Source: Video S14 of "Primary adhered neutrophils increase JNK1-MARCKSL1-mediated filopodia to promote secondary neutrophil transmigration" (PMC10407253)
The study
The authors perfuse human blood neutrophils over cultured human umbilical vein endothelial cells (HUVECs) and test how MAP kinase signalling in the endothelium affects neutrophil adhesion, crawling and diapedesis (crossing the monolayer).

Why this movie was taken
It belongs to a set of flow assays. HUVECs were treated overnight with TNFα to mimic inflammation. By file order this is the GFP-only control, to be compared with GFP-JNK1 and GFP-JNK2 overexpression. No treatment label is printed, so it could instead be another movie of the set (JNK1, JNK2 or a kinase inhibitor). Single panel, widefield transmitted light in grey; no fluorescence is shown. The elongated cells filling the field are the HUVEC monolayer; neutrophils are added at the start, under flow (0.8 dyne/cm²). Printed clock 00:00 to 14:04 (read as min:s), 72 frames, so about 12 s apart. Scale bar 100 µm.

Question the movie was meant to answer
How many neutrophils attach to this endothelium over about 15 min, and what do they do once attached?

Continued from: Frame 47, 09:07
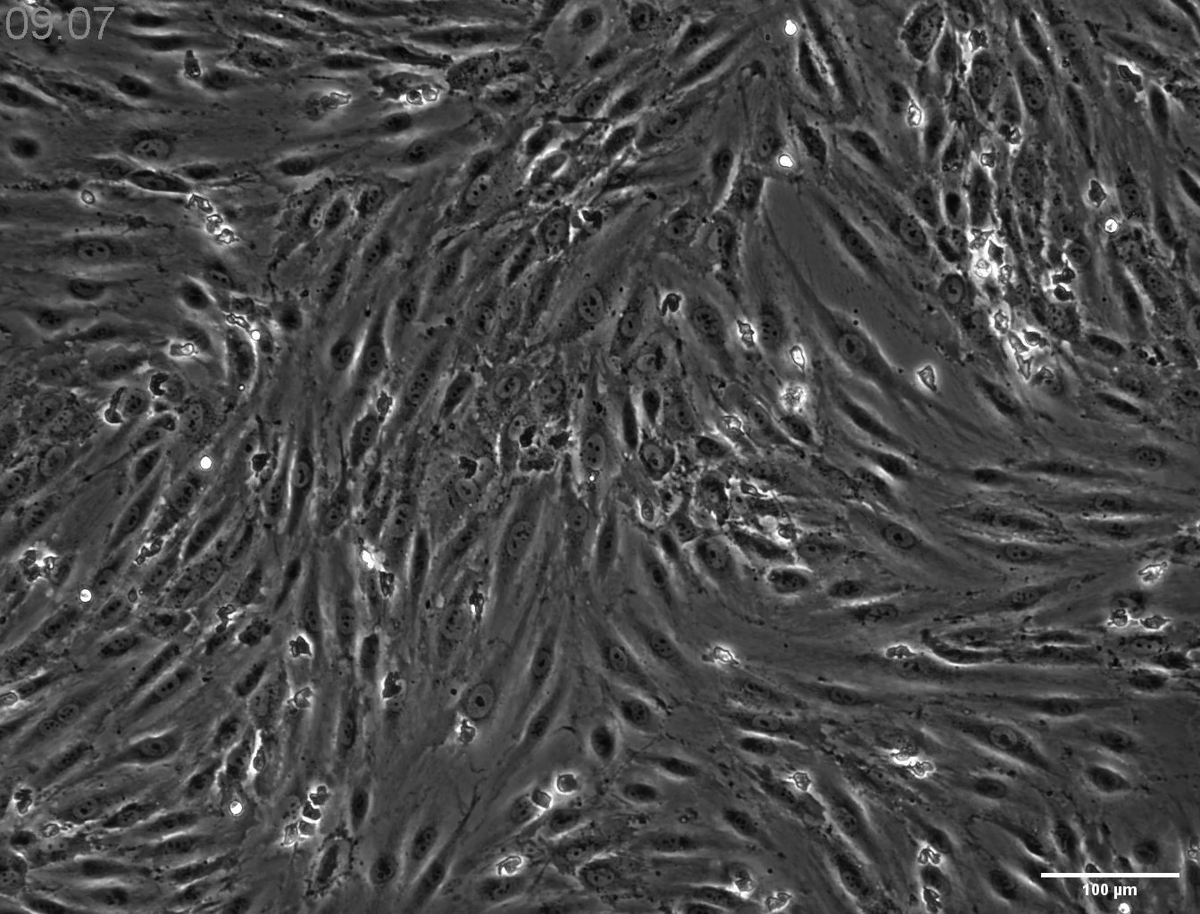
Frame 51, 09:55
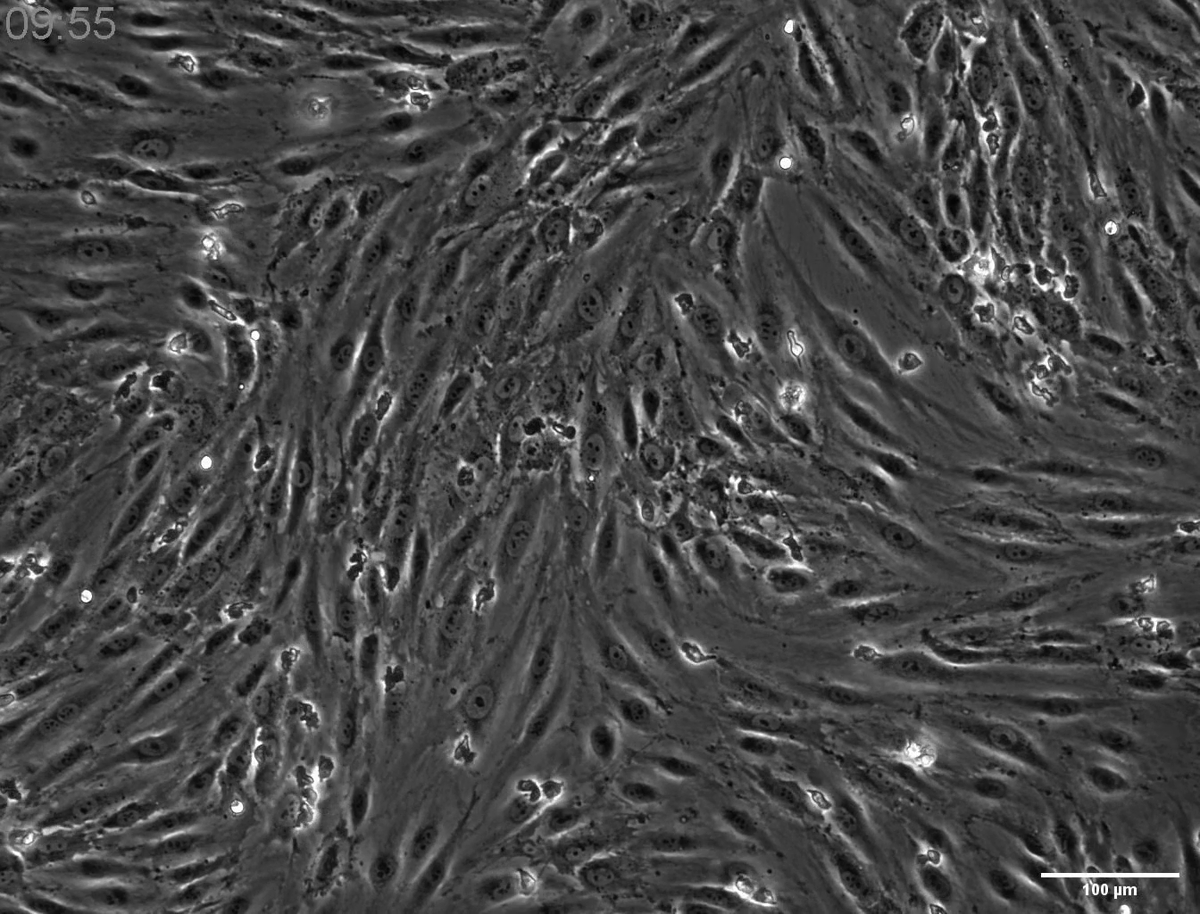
The attached neutrophils are still motile nearly ten minutes into the recording, and several more are flattening, although no new capture is evident. Left of centre, a neutrophil that had stayed bright for minutes puts out faint dark lobes by 09:31; these darken and grow as its bright body shrinks at 09:43, until only a small bright remnant is left at 09:55. This stepwise transfer makes it a strong candidate crossing. Another right of centre darkens over about 24 s and remains largely dark. Near the centre, one of two dark neutrophils shifts about 9 µm while staying solid dark, as expected of slow crawling beneath the sheet; its neighbour turns paler and bright-edged by 09:43, so it is a weaker candidate.

Above the sheet, the neutrophil off the HUVEC tip advances another 24 µm in fairly even steps, about 30 µm/min and fast for crawling. The one on the broad HUVEC covers about 18 µm. Between them and the centre, a bright neutrophil narrows into a flask shape with a thin neck, either a stretched tail or a front entering a tight gap.

Neutrophils at the lower right draw into a compact bright cluster, whereas the upper-left file compacts and then partly separates, so gathering is reversible there. The few round, unspread neutrophils remain fixed.

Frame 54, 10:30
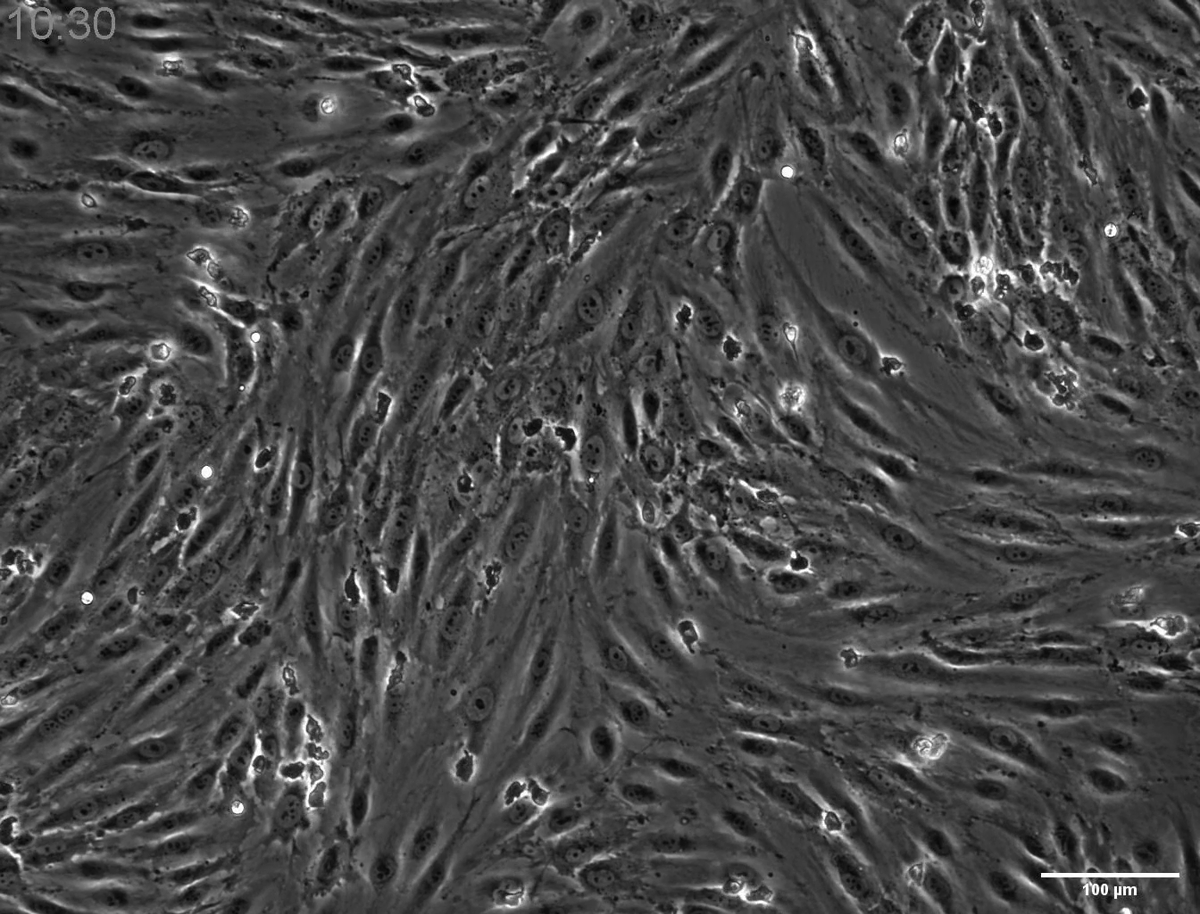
The attached neutrophils are still crawling, and several flatten almost together, with no clear new capture. Right of centre, the neutrophil on the broad HUVEC darkens within 12 s, then stays dark and lobed while shifting about 13 µm. Two more, one between it and the centre and one near the bright debris, also darken by 10:06 and persist. These are fresh crossing candidates. The bright halos around some are expected round any dark cell in phase contrast and do not show which side it is on, so flattening on top remains possible.

The flask-shaped neutrophil moves its bulk to the opposite end by 10:06, trailing a thin tail. It remains bright, which favours a stretched cell on top over a front entering a gap.

Near the top, a neutrophil still round at 10:06 is elongated and pale by 10:18, so my earlier suggestion that the unspread cells were never activated does not hold for all. Two other round ones shift about 7 µm in the same downstream direction without polarising, probably sliding under drag rather than crawling, so they were not fully fixed.

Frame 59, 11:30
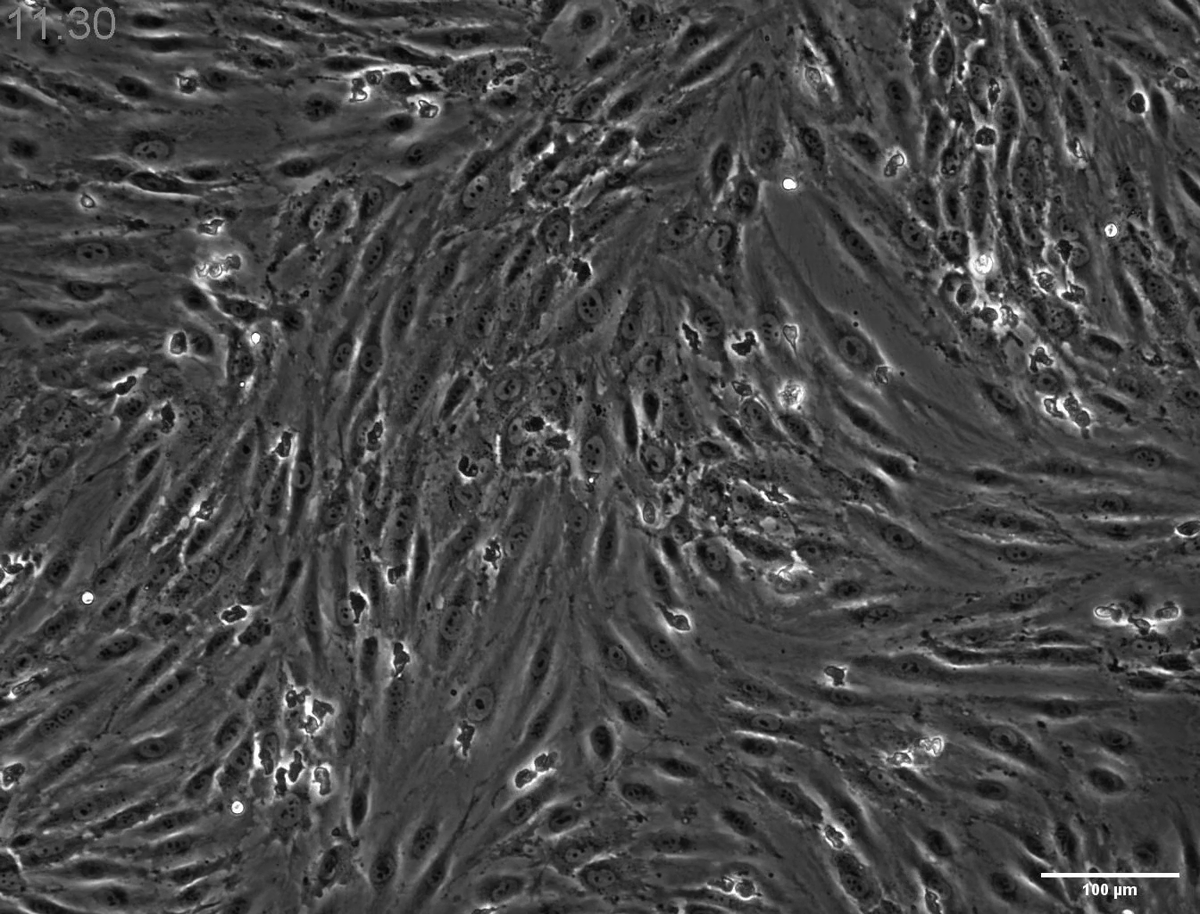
The attached neutrophils are still crawling, and this interval separates active movement from drag. Near the top, a round neutrophil slips about 9 µm downstream, along the axis of a short streak seen at 10:54. At the lower centre, a lobed neutrophil advances about 20 µm in even steps the opposite way, so its own actin-driven motility must be beating the flow. It turns bright-rimmed midway, then dark again, so it is more likely reshaping on top than crossing repeatedly.

Left of the lower centre, a dark neutrophil stretches along the HUVEC axis, then shortens as it advances about 15 µm, staying dark throughout. That fits crawling beneath the sheet, but flattened crawling on top remains possible. The neutrophil on the broad HUVEC becomes pale again, weakening its candidacy, while one at the left darkens by 11:06.

An unspread round neutrophil at the left is gone by 10:42 without leaving a dark body, probably detached after minutes of arrest. The passing cell produces no clear landing.

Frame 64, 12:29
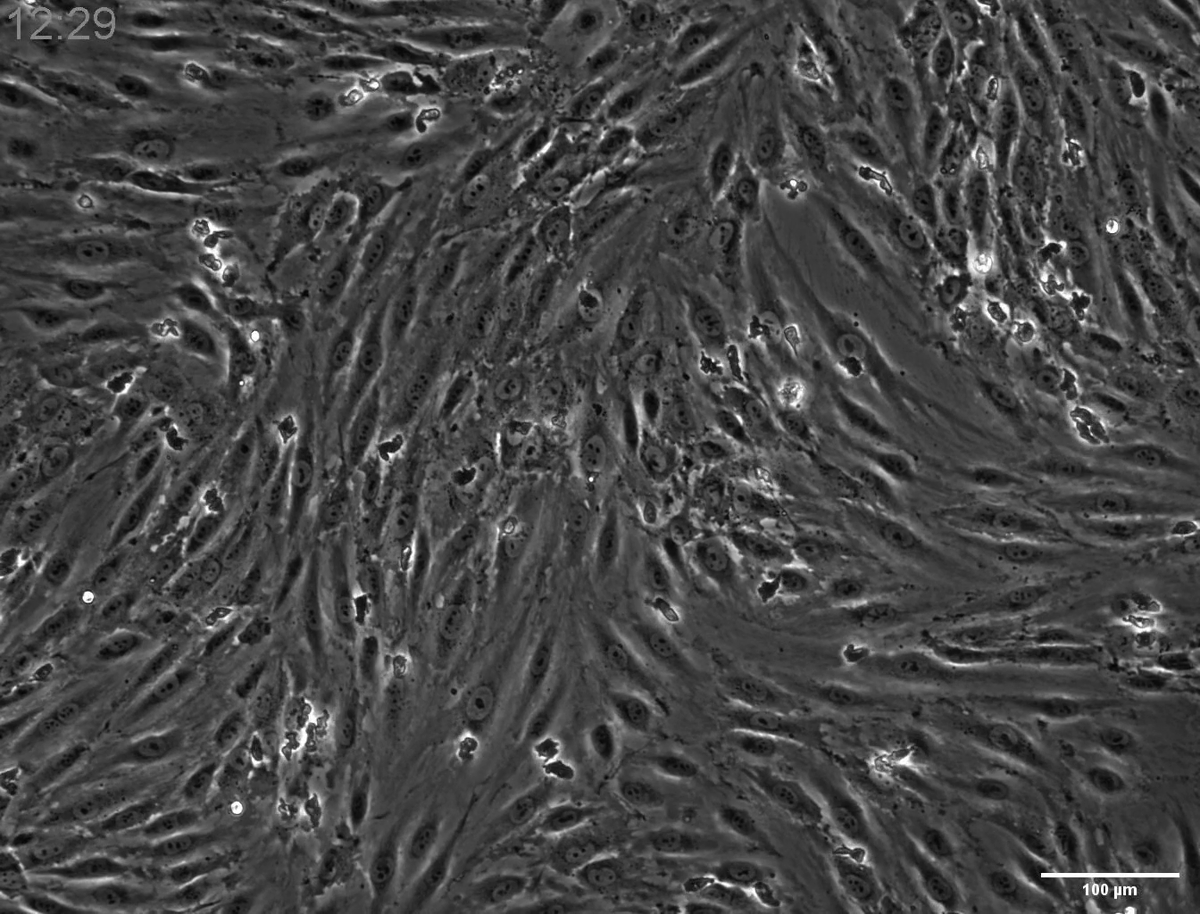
The attached neutrophils keep converting from rounded or bright-edged forms to flattened ones, and no new capture is evident. Near the top, the round neutrophil that earlier slid downstream still looks compact at 12:05, then is grey and lobed by 12:29. So minutes of weak holding need not end in detachment; a late chemokine or integrin signal probably triggered spreading.

Right of centre, a neutrophil beside the bright debris turns dark and lobed by 12:05 and stays so. A clump at the right flattens over the same time while shifting about 20 µm. These are fresh crossing candidates, though darkening alone does not exclude flattening on top.

One neutrophil moves about 20 µm onto the body of a broad HUVEC, darkening beside the nucleus. That far from a visible border, it may be flattened on top or already crawling underneath. Another, right of the lower centre, stays nearly put until 11:54, then advances roughly 20 µm, so crawling is intermittent. Several round neutrophils remain unspread.

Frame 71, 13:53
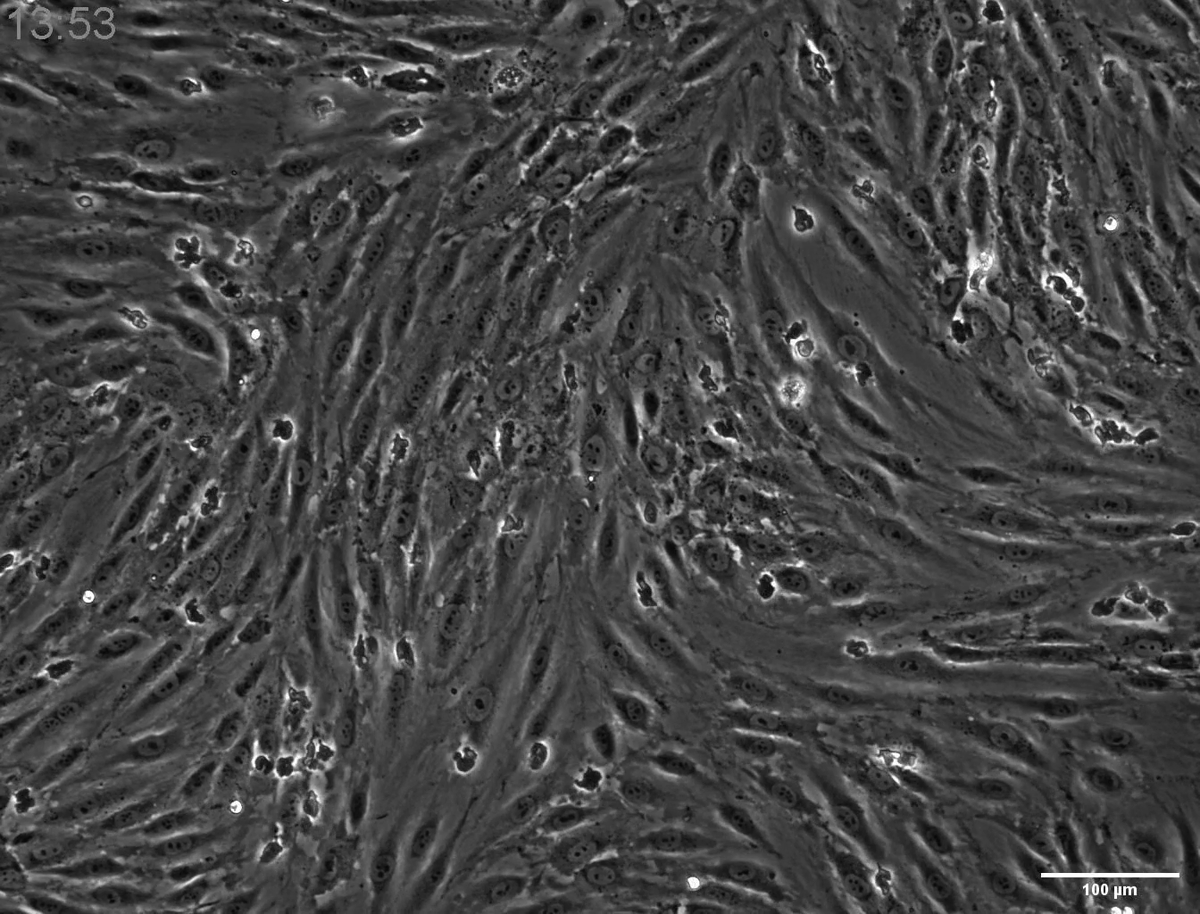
The attached neutrophils are still crawling and regrouping near the end of the recording, and clusters prove to be temporary. At the right, a neutrophil moves down to join the flattened clump, which then strings out into a file about 65 µm long, probably following a HUVEC border. At the lower centre, two touching cells drift apart to about 40 µm, and a bright clump at the lower left resolves into separate dark, lobed cells.

Right of centre, a bright neutrophil extends a dark lobe by 12:53, darkens, then advances about 24 µm onto a broad HUVEC. Below the bright granular body, another puts out a grey lobe by 12:41, is wholly dark by 12:53, then crawls about 30 µm while staying dark, a stronger candidate for movement beneath the sheet.

One neutrophil does the reverse. At the lower centre, a flat, dark cell lying at a HUVEC border shows a bright spot at 12:41 that grows at 12:53 and forms a round, bright body by 13:16, with no dark part left. This is a resident cell rounding up, not a late capture. It could be a partly entered neutrophil withdrawing, or one that only flattened and rounded on top.

At the upper left, a bright neutrophil becomes a hazy, pale disc by 13:41, either spreading very thin or lifting out of focus. The few long-fixed round cells remain unspread.

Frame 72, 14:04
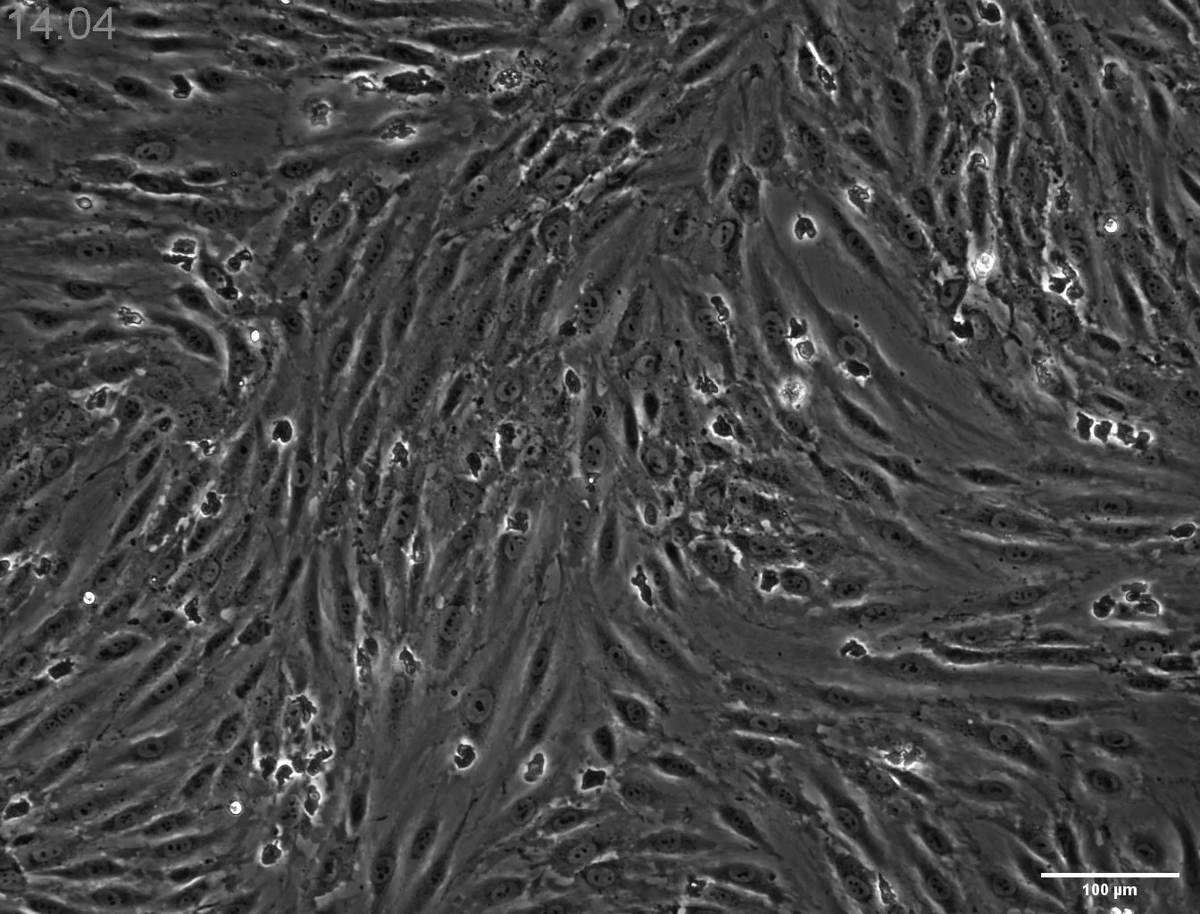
The attached neutrophils are still reshaping at the last frame, with no clear new capture, and the direction of change remains mixed. At the upper left, one bright-edged neutrophil turns dark within 12 s while a nearby dark one becomes pale. Slightly lower, two neighbours exchange appearances in the same way. Opposite changes so close together argue against a focus shift and suggest each cell flattens and thickens on its own schedule. The hazy disc regains a lobed outline, so its thinning or lifting was reversible.

At the right, the file tightens from about 65 to 55 µm as a row of dark cells, showing again that clusters are dynamic. At the lower centre, the neutrophil that had rounded up is dark and lobed again, about 15 µm across with a small bright spot, so it has flattened a second time at the same border. One cell can therefore go from dark to bright and back within about a minute and a half.

This endothelium captured about 90 neutrophils at peak; most that stayed polarised and crawled, and a few remain round. Many probably crossed, because bright bodies were repeatedly replaced by dark lobes in steps, but frequent reversals mean dark cells cannot simply be counted as completed diapedesis.

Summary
The inflamed HUVEC sheet stays confluent while it captures a bolus of neutrophils and changes their behaviour. From other work, selectins slow the cells, and chemokines then activate β2 integrins that bind ICAM-1. None is evident until 01:23. The first are held at 01:35, rising to about 40 at 02:10, 70 at 02:46 and 90 at 03:10–03:46, when losses roughly balance arrivals. Newcomers often settle beside held cells. From 02:10, arrested cells become pear-shaped or wedge-shaped, and many then crawl, some across or against the flow axis, so their own motility moves them.

From 02:58, bright cells become dark and lobed in steps: a dark lobe grows beside a bright body that shrinks and disappears, in one case about two minutes after capture. This is the expected look of a front slipping beneath the endothelium ahead of the cell body. Passing cells are rare by 04:57. The only later round newcomer, at 05:57, is probably a cell carried 90 µm downstream and caught again. The very dark area added by neutrophils roughly doubles from 03:34 to 08:19 and then levels off, while the bright area falls by nearly 40% by 14:04. Individual cells switch both ways, but the population shifts toward flattened states, probably including many completed crossings.

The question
The movie answers partly. It shows attachment well: about 90 neutrophils at peak (03:10–03:46), roughly 155 per mm². Cumulative capture is probably higher, because cells also leave. The fates of attached cells are clear as categories: most polarise and crawl, some round ones slip downstream or detach (04:45–04:57, 05:45–05:57, 06:56–07:08, 10:42), and a few stay round to 14:04. Diapedesis is likely but not counted. Bright-to-dark change is a usual score for transmigration (PMC7888707), and the stepwise changes at 02:58–03:46, 07:56–08:31 and 09:31–09:55 fit it; partly bright, partly dark cells are scored only as shape-changed in a monocyte protocol (PMC11577181). Reversals at 05:57–07:08 and 12:41–14:04 mean darkness alone cannot prove it. Three companion movies peak between roughly 90 and 165 bright cells by the same measure, but none carries a treatment label, so the role of JNK cannot be judged.

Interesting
1. Neutrophils flatten, darken and then become bright again (06:32, 07:08, 14:04); one dark cell at a border turns fully round and bright by 13:16, then dark again by 14:04. They may enter and withdraw, or only reshape on top. Reverse crossing is known in mouse venules (PMC4504024), but this movie cannot show it. I am confident in the reversals, not the cause. Fast confocal stacks with labelled VE-cadherin and neutrophil membrane would separate these.

2. Four round neutrophils occupy nearly the same sites at 09:55 and 14:04, while their neighbours crawl. They may lack a local chemokine cue, be poorly primed or be damaged. Persistence is clear; the cause is a guess. Viability dye, reporters of active β2 integrin and late chemokine addition would test it.

3. Neutrophils land beside held cells (02:10–03:10) and later form temporary files, including one at the right edge at 14:04. Secondary capture, LTB4 signalling or adhesive HUVEC borders could explain this. Confidence is moderate for grouping, low for mechanism. Spatial statistics against labelled borders, PSGL-1 or L-selectin blockade, and BLT1 antagonists would distinguish them.

